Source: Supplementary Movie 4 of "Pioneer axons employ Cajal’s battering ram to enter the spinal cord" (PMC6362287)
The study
The authors film living, anaesthetised zebrafish embryos to ask how the first (pioneer) sensory axons of the dorsal root ganglia (DRG) interact with the edge of the spinal cord at the dorsal root entry zone (DREZ).

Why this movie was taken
It shows axon actin and the radial glial boundary together from three directions. Tg(sox10:lifeact-gfp); Tg(gfap:nsfb-mcherry) animal, no drug or lesion mentioned. Green is Lifeact-GFP, marking F-actin in sox10-expressing cells, including the DRG neuron and its axon; red is mCherry in radial glia, which line the spinal cord edge. Spinning disk confocal. Large right panel: lateral z-projection; left strip: y-orthogonal (cross-sectional) view; top strip: dorsal view. Other green structures are not identified. Excerpt from a 24-h time-lapse, 48-72 h post fertilization, stacks every 5 min. The printed clock runs 0 to 2440 min, longer than the stated 24 h, so absolute times are uncertain. No scale bar.

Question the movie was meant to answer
How do the shape, position and Lifeact-GFP signal of the axon change over time relative to the radial glial boundary, seen from each direction?

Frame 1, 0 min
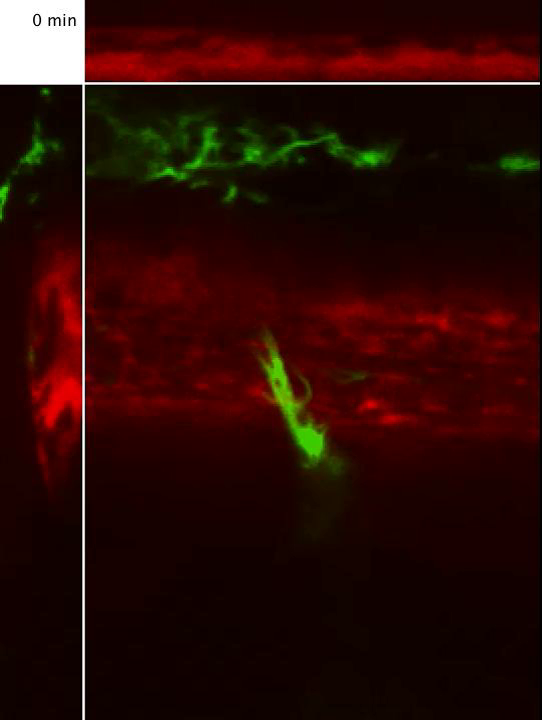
A dorsal root ganglion neuron is sending its pioneer axon dorsally along the side of the spinal cord, toward or already at the dorsal root entry zone. The neuron sits in the periphery, and its central axon must cross the cord's edge to connect skin to spinal circuits. That edge is built by radial glia, whose end-feet normally form a continuous limiting layer beneath a basement membrane. In other invading cells, actin-rich protrusions help breach such barriers; this movie can test whether the axon concentrates F-actin where it meets the glia.

Lifeact-GFP is brightest in a compact ventral region that runs without a break into a thick shaft. This is probably the base of the axon at the dorsal neck of the cell body, with the cell body itself in the dimmer haze just ventral to it. The shaft frays into fine, filopodia-like processes at its tip, with a thin curved process on one side. The axon therefore looks like an exploring growth cone, with no single dominant actin focus yet. In the lateral projection it overlaps the radial glia, but that view collapses depth. The cross-section shows only faint Lifeact signal at the outer glial margin, suggesting contact with the edge and giving no clear evidence of entry. The dorsal view shows glia without a distinct axon. The branched sox10-expressing cells farther dorsally are unidentified, possibly neural crest derivatives such as pigment cells.

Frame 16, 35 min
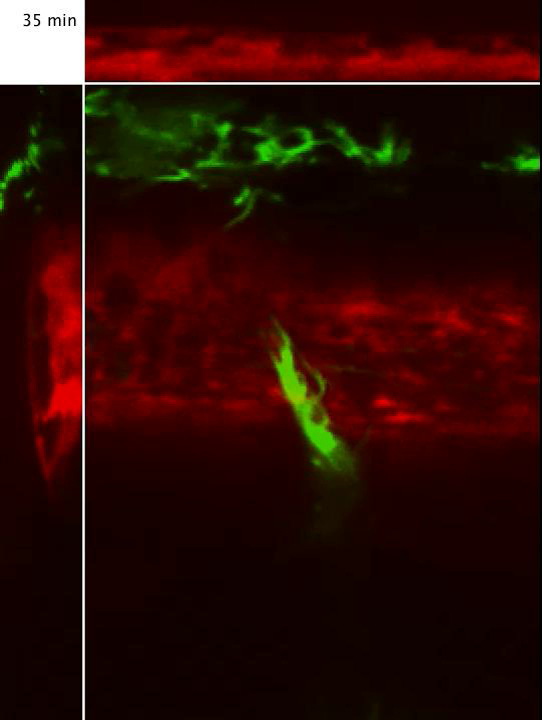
The pioneer axon is remodelling its actin protrusions rather than advancing. Its tip still frays into fine filopodia at about the same dorsal level, and most of the shaft's apparent sideways shift is shared by the glia, so it is tissue drift. Filopodia flanking the tip become fewer, while Lifeact-GFP fills the shaft more evenly. The single curved side process becomes a more complex set of loops. This turnover over tens of minutes fits a growth cone sampling the glial surface through actin assembly and retraction, still without one stable actin focus.

A faint, thin process beside the axon, present from the start as a separate streak, lengthens along the cord and comes to abut the side loops in projection. Because it began apart from the shaft, it may belong to another sox10-expressing cell, such as an oligodendrocyte precursor, which this promoter also labels (PMC9207214).

The cross-section shows no Lifeact inside the glial edge. The faint marginal signal is gone, but drift could have moved it out of that plane. Dorsally, an unidentified sox10-expressing cell steadily extends a thin process toward the cord.

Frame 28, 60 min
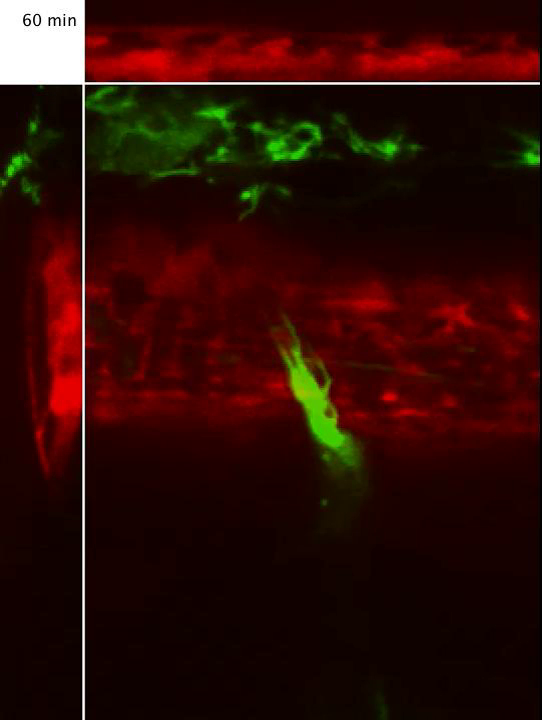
The pioneer axon is still probing rather than advancing. Its tip moves only about as far as the neighbouring glia, so most of that shift is tissue drift. Its actin is rearranging: the distal end splits into several separate, roughly parallel filopodia, while the lower shaft fills into a more solid Lifeact-GFP band as the gaps there close. The side process briefly puts out a short spur, then folds back into a narrow loop. Filopodia are probably still assembling at the tip while processes farther back bundle or retract. Bright actin remains spread along the shaft, and the cross-section shows none inside the glial edge, so entry is not evident.

The faint longitudinal process reaches farther along the cord, beyond what drift explains, while its near end fades. This again favours a separate sox10-expressing cell over a branch of this axon.

The dorsal cell's process has shortened, so its earlier extension was not sustained.

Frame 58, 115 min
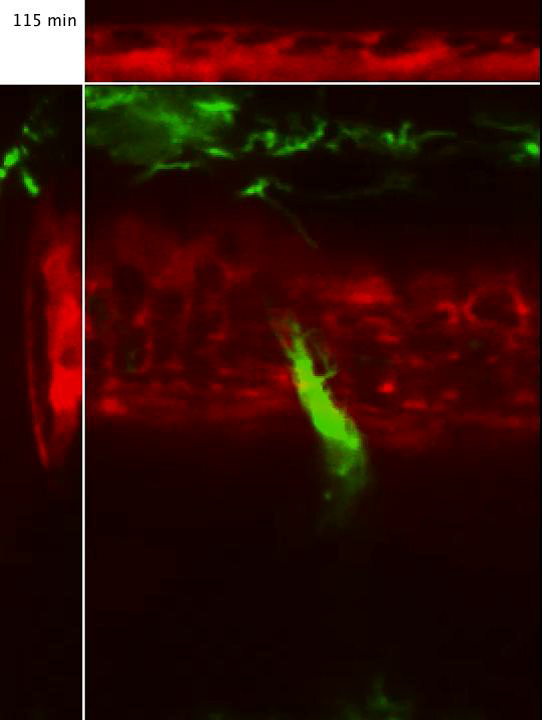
The pioneer axon holds its position at the glial edge while its actin consolidates in the shaft. The tip stays at about the same dorsal level, but its separate filopodia give way to a shorter, denser tuft. The side loop opens into short, hooked spurs, and strong Lifeact-GFP extends a little farther ventrally. Long probes are probably being withdrawn or bundled as actin is reorganised, although no compact focus stands out. The cross-section still shows no axonal Lifeact inside the glial margin, so there is no evidence of entry.

The faint longitudinal process fades early in the interval and is no longer visible by the end, so its extension was not sustained; it retracted or left the imaged depth.

The dorsal sox10-expressing cell loses its short ventral process, then late in the interval quickly sends a long, thin one to the dorsal margin of the glia, where it pauses. Its weak Lifeact signal fits a slender exploratory protrusion, and nothing shows contact with the axon.

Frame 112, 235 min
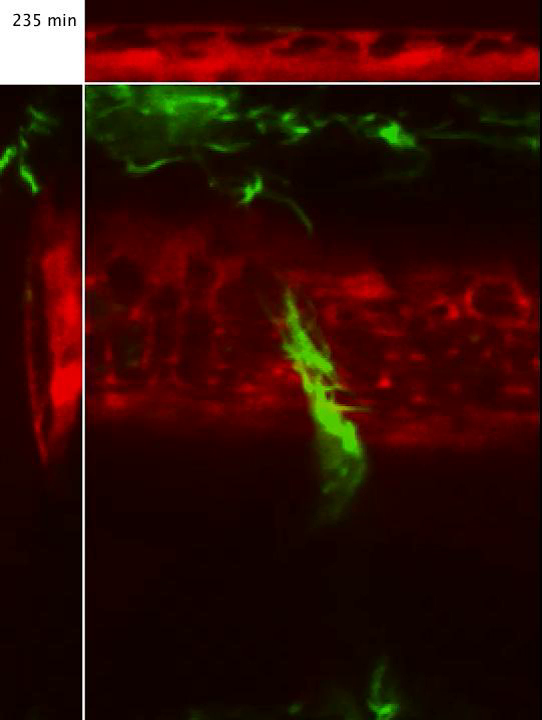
The pioneer axon is now advancing dorsally along the edge of the cord and shifting its actin forward. With tissue drift removed, its tip climbs by roughly a seventh of the glial band's height, mostly after 140 min. The tuft first loosens into parallel filopodia that lead this advance. From about 190 min Lifeact-GFP then fills the distal shaft, and the filopodia converge on a tapered tip. The once-solid proximal band becomes ragged, and late in the interval short spikes emerge from one side of the mid-shaft. The growth cone is probably bundling its leading filopodia while assembling new protrusions behind them. The signal is still distributed, without a stable focus.

Faint Lifeact signal reappears along the outer glial margin in cross-section from about 175 min, and a faint streak lies at the outer edge in the dorsal view by the end. Both fit an axon pressed against the boundary; neither shows entry.

The dorsal sox10-expressing cell keeps its long process near the glial margin, so this extension is more durable than its earlier ones. Far ventrally, another unidentified sox10-expressing cell extends a process dorsally.

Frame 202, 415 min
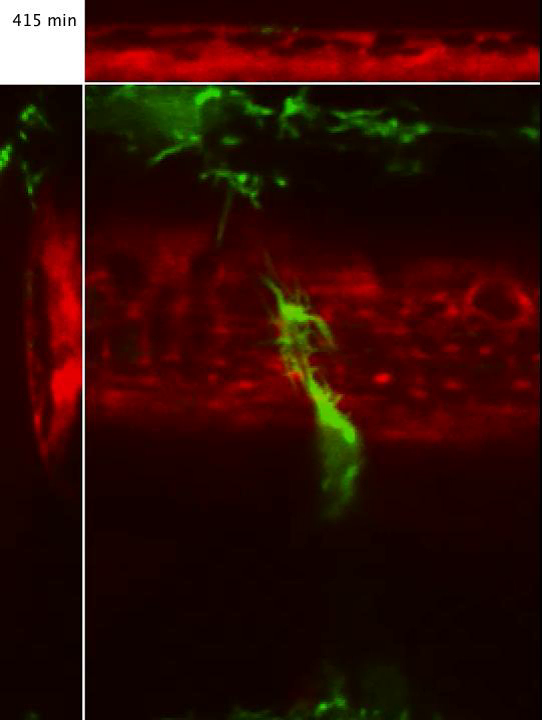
The pioneer growth cone is opening into a network of protrusions, then gathering F-actin near its leading end. By about 290 min a thin filopodium reaches farther dorsally than the nearly stationary glia can explain, but the dense axon behind it does not follow. The distal shaft loosens into curved loops, and the mid-shaft spikes withdraw. From about 360 min Lifeact-GFP builds into a compact distal patch, which by 415 min is brighter and bears radiating spikes. This is the first candidate actin focus; it could be an early invasive structure or simply a hub where filopodia converge, and its persistence will help distinguish them. Faint Lifeact in the dorsal and cross-sectional views stays at the outer glial edge, so entry is still not evident.

Below the bright neck, the dimmer, smooth-edged region more clearly resembles the cell body.

The dorsal sox10-expressing cell's long process fades, so it was less durable than I suggested; the cell branches more and later sends a new one toward the glia in another direction. The far-ventral process also withdraws after about 325 min.

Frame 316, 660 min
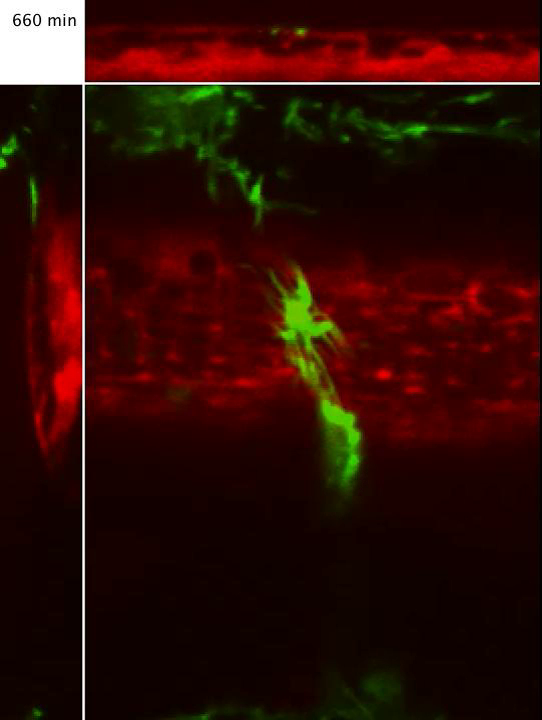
The pioneer axon has turned its provisional actin patch into a persistent hub. Lifeact-GFP at the distal axon condenses from about 460 min and is dense by 500 min. It stays at nearly the same glial level while filopodia fan out dorsally and a curved arm bends back ventrally. The hub holds through more than ten successive image stacks, about an hour at the stated 5-min interval, which argues against a chance crossing of filopodia; actin is probably being assembled and anchored there, as in an invasive structure or a stalled growth cone. One thin filopodium reaches the dorsal glial margin and turns along the cord at about 500-600 min, so the axon is already sampling that site. By 660 min the hub has lengthened into thick dorsal spikes.

The shaft behind it narrows to one curved strand around 560-575 min, then separates into parallel strands, while bright actin spreads along one edge of the cell body. Dorsal-view puncta brighten but remain at the outer glial edge, so entry is still not shown.

The dorsal sox10-expressing cell sends a new process toward the axon's filopodia, nearly meeting them in projection at 615 min, then retracts it. The dorsal cross-sectional streaks around 560 and 660 min probably belong to this cell.

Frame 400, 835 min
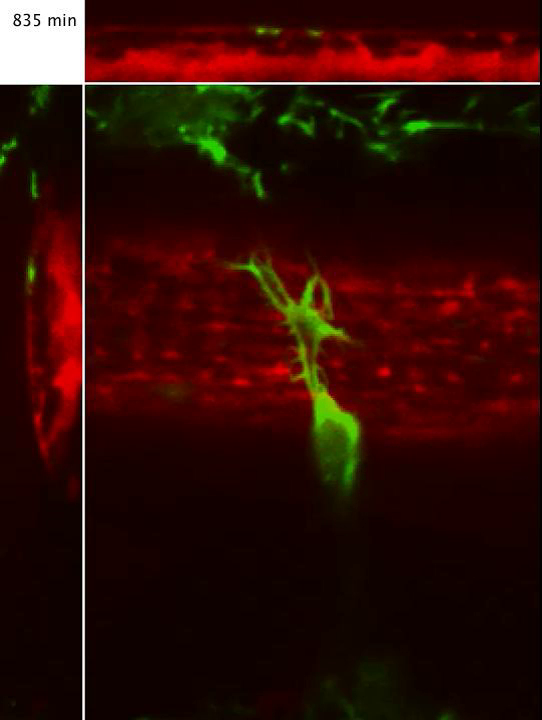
The pioneer axon dismantles its actin hub and redistributes F-actin into branches. The hub stays dense until about 740 min, then dims from 750 min and by 835 min is a star-shaped junction with a fainter centre. A dorsal process thickens as the hub fades and probes past the dorsal glial margin around 775 min, then folds into short loops by 800-810 min. A neighbouring thin process, extending again since about 700 min to the site at the glial margin sampled earlier, turns along the cord and instead persists, becoming brighter and branched. The axon is probably reallocating actin and stabilising one probe over another, perhaps an early arm; DRG axons elsewhere bifurcate along the cord.

The hub was thus persistent but not permanent. Invasive actin foci can dissolve after breaching, but so can a failed attempt: Lifeact brightens in cross-section by 835 min, flush with the outer glial line, so entry remains unproven. The cell body now shows a bright actin cortex around a dim interior.

The dorsal sox10-expressing cell holds a thin process through 775 min, then withdraws it.

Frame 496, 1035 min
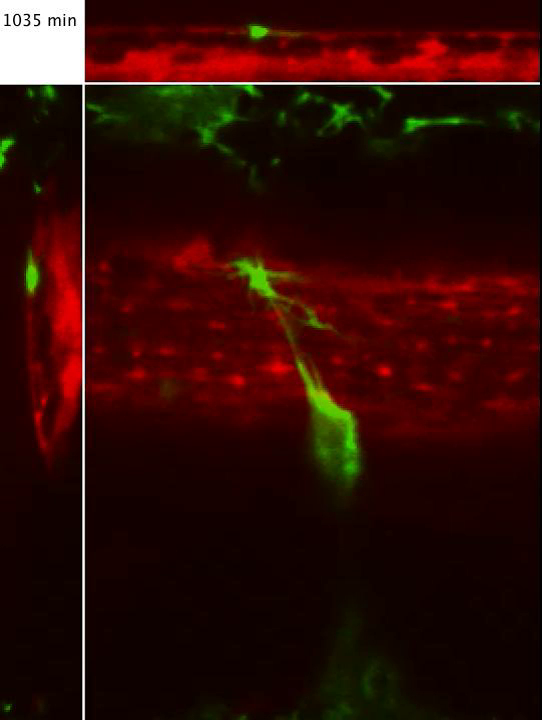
The pioneer axon is rebuilding its F-actin into a focus at the dorsal glial margin, at the end of the probe that persisted earlier. Lifeact-GFP gathers there by 900 min, is compact by 935 min, then enlarges and sprouts radiating filopodia, some lying along the cord. The old junction fades where it was, so the new focus probably forms by local assembly rather than by the hub sliding forward. The two strands leading to it merge by 935 min, the shaft thins and loses its side spikes, and the competing looped branch shrinks to a slender side process. The axon is thus concentrating actin at one site, as expected of an invasive structure or a paused growth cone.

In cross-section the focus becomes a bright spindle, and in the dorsal view a single punctum with a thin tail along the cord. Both sit on or straddle the outer glial line, so firm engagement is likely but entry is unproven. Radial glial mCherry also brightens locally beside the tip, but only from about 985 min, after the focus has become compact; whether the axon causes this is unclear.

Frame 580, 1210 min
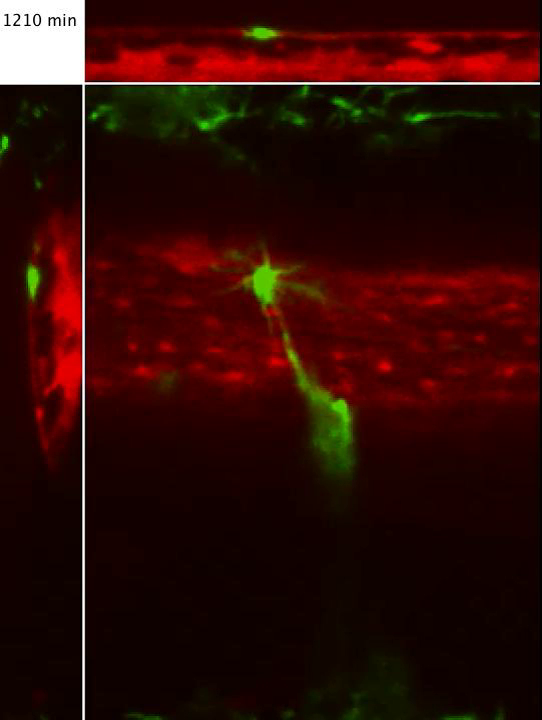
The pioneer axon is holding its actin focus at the dorsal glial margin and condensing it. Lifeact-GFP goes from an irregular tuft to a dense, rounded core with filopodia radiating in nearly every direction by 1210 min, yet the core barely moves relative to the glia. The looped side process briefly lengthens at 1060 min, then is withdrawn by about 1115 min. Broader arms along the cord replace it, prominent at 1150-1175 min on both sides of the core and fainter by 1210 min. The axon is probably anchoring one site while its flanking probes turn over, consistent with an invasive structure or a paused growth cone.

Just behind the core, the shaft separates into faint strands, and Lifeact in the cell body cortex dims, leaving F-actin concentrated distally.

The dorsal view shows the core slightly elongated along the cord, but there and in cross-section it stays flush with the outer glial line, so entry remains unproven. The neighbouring glial mCherry patch stays bright to about 1165 min, then loses only about a third of its gain by 1210 min while the focus strengthens, so the two do not track each other closely.

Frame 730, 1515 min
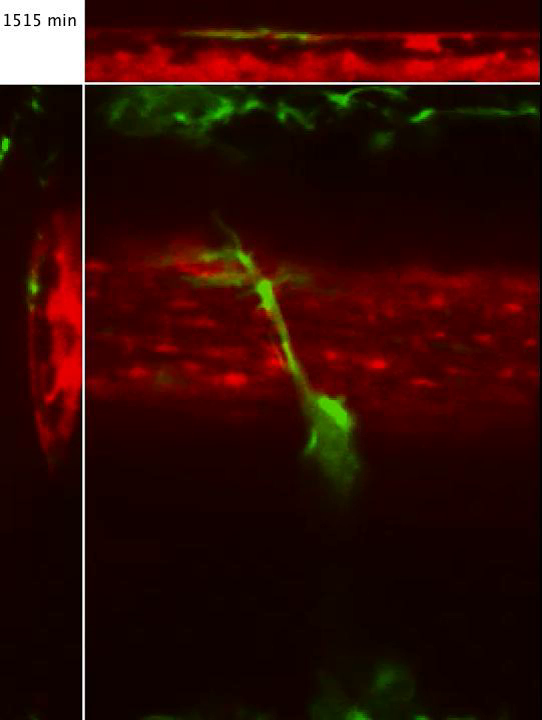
The pioneer axon is disassembling its actin focus and redirecting F-actin into arms along the cord. The core stays dense through 1360 min, loosens at about 1400-1415 min, re-forms by 1425 min and holds to about 1475 min, and by 1515 min is only a small swelling on a straighter, more solid shaft. As it first loosens, at about 1375-1400 min, the shaft just behind it springs into several arched strands, which then fold back into one stalk; the axon probably lets its actin bundles separate before it simplifies. The arms change unequally: one reaches farthest around 1310 min and then shortens, while the opposite side grows from a small tuft into two roughly parallel branches. A thin filopodium also probes past the dorsal glial margin.

In the dorsal view, the single punctum becomes a flat streak spreading both ways along the glial edge. In cross-section, the spindle thins into small puncta. Lifeact now overlaps the glial line more than it bulges outside it. This sequence fits an axon that has breached the edge and begun bifurcating, but growth along the outer surface would look similar at this resolution.

Lifeact also strengthens at the cell body's dorsal neck, so F-actin is no longer concentrated distally.

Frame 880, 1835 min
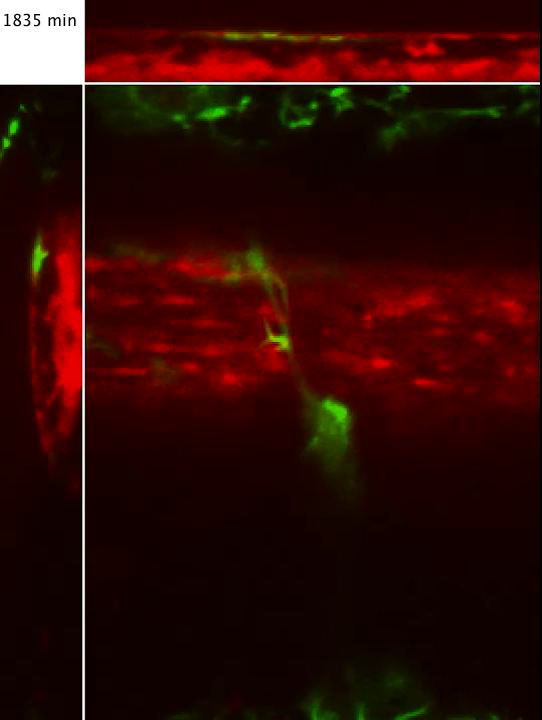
The pioneer axon is spreading its F-actin out of the dorsal focus, feeding arms along the cord while starting a separate protrusive site farther back. The dorsal tip briefly gathers Lifeact-GFP and spikes near 1570 min, then softens into a dim node. One arm reaches farthest along the cord by about 1675-1725 min, then fades. The shaft's old swelling sends a long curved filopodium ventrally at about 1590-1635 min and is gone by 1725 min. Meanwhile a mid-shaft loop becomes, by about 1690 min, a bright, spiky focus that stays put through 1835 min. It may be a collateral sprout or a follower axon's growth cone; its distance from the entry site argues against it driving entry there.

In cross-section, Lifeact re-forms as a bright wedge with a spur pointing into the cord, medial to the outer glial line, from about 1690 min and again clearly at 1835 min. In the dorsal view the streak's peak shifts from the line to just inside it, by a little under half the line's apparent thickness. This is the strongest sign of entry so far, although resolution and a single cross-sectional plane leave its depth uncertain. From about 1700 min radial glial mCherry also starts to dim in a patch beside the shaft.

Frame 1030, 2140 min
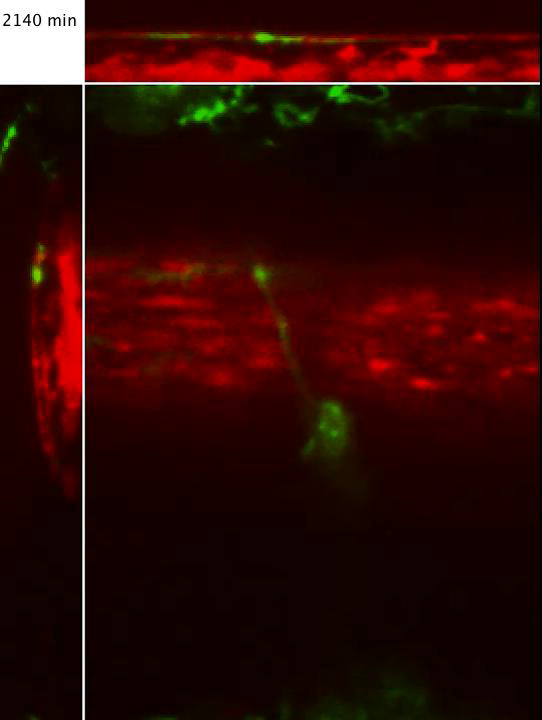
The pioneer axon is consolidating into a simple stalk while its arms extend along the cord in both directions. By 1885 min the mid-shaft focus and paired strands are replaced by one smooth shaft, so that focus was a transient protrusion and my collateral-sprout or follower-axon idea loses support. By 1985 min a Lifeact-GFP patch separates from the dorsal tip, then moves steadily along the cord through 2140 min, beyond glial drift, while dimming. It is probably a branch growth cone trailing a slender, actin-poor arm. The dorsal view shows a second, fainter streak running the opposite way from the same point. The tip loses its dorsal cap and settles level with these arms; a compact punctum re-forms there by about 2110 min, likely marking the branch point.

This strengthens bifurcation. The inward spur is gone, but the dorsal-view streaks stay on or just inside the outer glial line, which favours arms within the cord without settling their depth.

Radial glial mCherry beside the shaft has fallen by about a fifth since 1650 min while glia on either side keep theirs. The glia may be rearranging around the axon, or an overlying cell may be blocking light.

F-actin also dims at the cell body's neck. An unidentified longitudinal process extends along mid-cord, then fades after about 2000 min.

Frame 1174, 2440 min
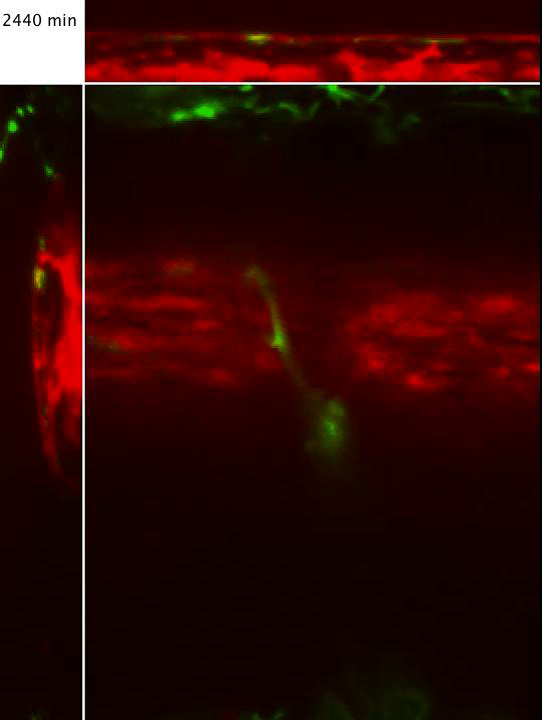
The pioneer axon is settling into a simple stalk with its branch point at the glial edge, and its last actin focus there is winding down. Lifeact-GFP first refills the shaft and swells the tip into a club by 2190-2240 min, which holds through 2340 min. The tip then loosens, briefly showing fine filopodia at 2390 min, and is dim by 2440 min. A mid-shaft spur grows and withdraws by 2290 min, leaving a small persistent swelling.

The migrating arm patch fades, so its growth cone has either lost F-actin or retracted. In the dorsal view, the faint streak on the opposite side persists, and from about 2400 min thin Lifeact appears farther along the cord on that side; it may be the other arm extending, or a process of a neighbouring neuron or another sox10-expressing cell, since continuity is unclear.

In cross-section, radial glial label just dorsal to the tip extends inward from about 2290 min and by 2410 min bridges the edge and the deeper glia. The gap in glial label beside the shaft persists, so the local glial change is not brief. The final punctum overlaps the glial line in cross-section and dorsal view, favouring an axon embedded at the boundary. Bifurcation fits successful entry, but these views do not prove it.

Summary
A dorsal root ganglion neuron sends its pioneer axon dorsally along the cord's radial glial edge and repeatedly assembles, anchors and dismantles F-actin there. The axon probes with frayed filopodia at nearly the same level to 115 min, then climbs by about a seventh of the glial band's height by 235 min. Lifeact-GFP builds a distal patch from 360 min that becomes a dense hub at about 500-740 min, then disperses into branches by 835 min. A thin probe persists while a thicker neighbour collapses. At its end, near the dorsal glial margin, a second focus forms from 900 min and stays anchored, with one brief loosening near 1410 min, until about 1475 min. It then gives way to arms along the cord, and the dorsal view changes from a punctum to a streak running both ways. A transient mid-shaft focus is gone by 1885 min. The axon ends as a simple stalk with dim actin. The sequence fits focal actin preceding entry and bifurcation, but growth along the outer surface remains possible.

The printed clock probably runs fast: the images change only once per 12.5 clock min. If each is one 5-min stack, the 196 images span about 16 h and clock durations should be divided by 2.5.

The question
The movie answers this partly. It clearly shows changes in shape and Lifeact-GFP: a frayed tip (0 min), a denser tuft (115 min), a branched junction after the first hub (835 min), a dense core at the dorsal margin (1210 min), arms along the cord (1515 min) and a dim stalk (2440 min). Position along the cord's side is also clear: the tip ends farther dorsal within the glia. Depth shifts inward but is not settled. In the dorsal view the second focus is centred on the outer glial line and bulges outside it; by 1690-1835 min the streak peaks just inside the line, by a little under half the line's apparent thickness, and a cross-sectional spur points inward. The arms stay on or just inside the line to 2140 min, and the final punctum overlaps it. Entry is therefore likely but unproven, and no breach is seen directly.

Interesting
First, the neuron makes two long-lived actin foci at different sites, and only the dorsal one leads to arms along the cord. The first may be a failed attempt, or a staging point. Even at 5 min per image they last about 1.5 h and 3 h, longer than the roughly 40 min quoted for actin concentrates during developmental entry (PMC6996490). Moderate confidence; test by adding a basement-membrane reporter and photo-disrupting each focus.

Second, the thinner probe outlasts a thicker, actin-rich competitor at 775-835 min, at a site on the glial margin the axon had already sampled from about 500 min. Stability may depend on microtubule capture or adhesion more than on F-actin. Low confidence, from one event; test with a microtubule plus-end reporter and adhesion-complex imaging across many axons.

Third, the radial glia change beside the axon. A dark space already separates the outer glial line from deeper glia by about 115 min, once early drift settles; it may hold axon tracts, since sensory axons run in the dorsal longitudinal fasciculus (PMC9207214). Later, from about 1700 min, glial mCherry beside the shaft falls by about a fifth while glia on either side keep theirs. The glia may be rearranging around the axon after the arms form, rather than clearing a path first. Low confidence, because an overlying pigment cell could shade this region; test with transmitted light and by imaging segments with the ganglion ablated.

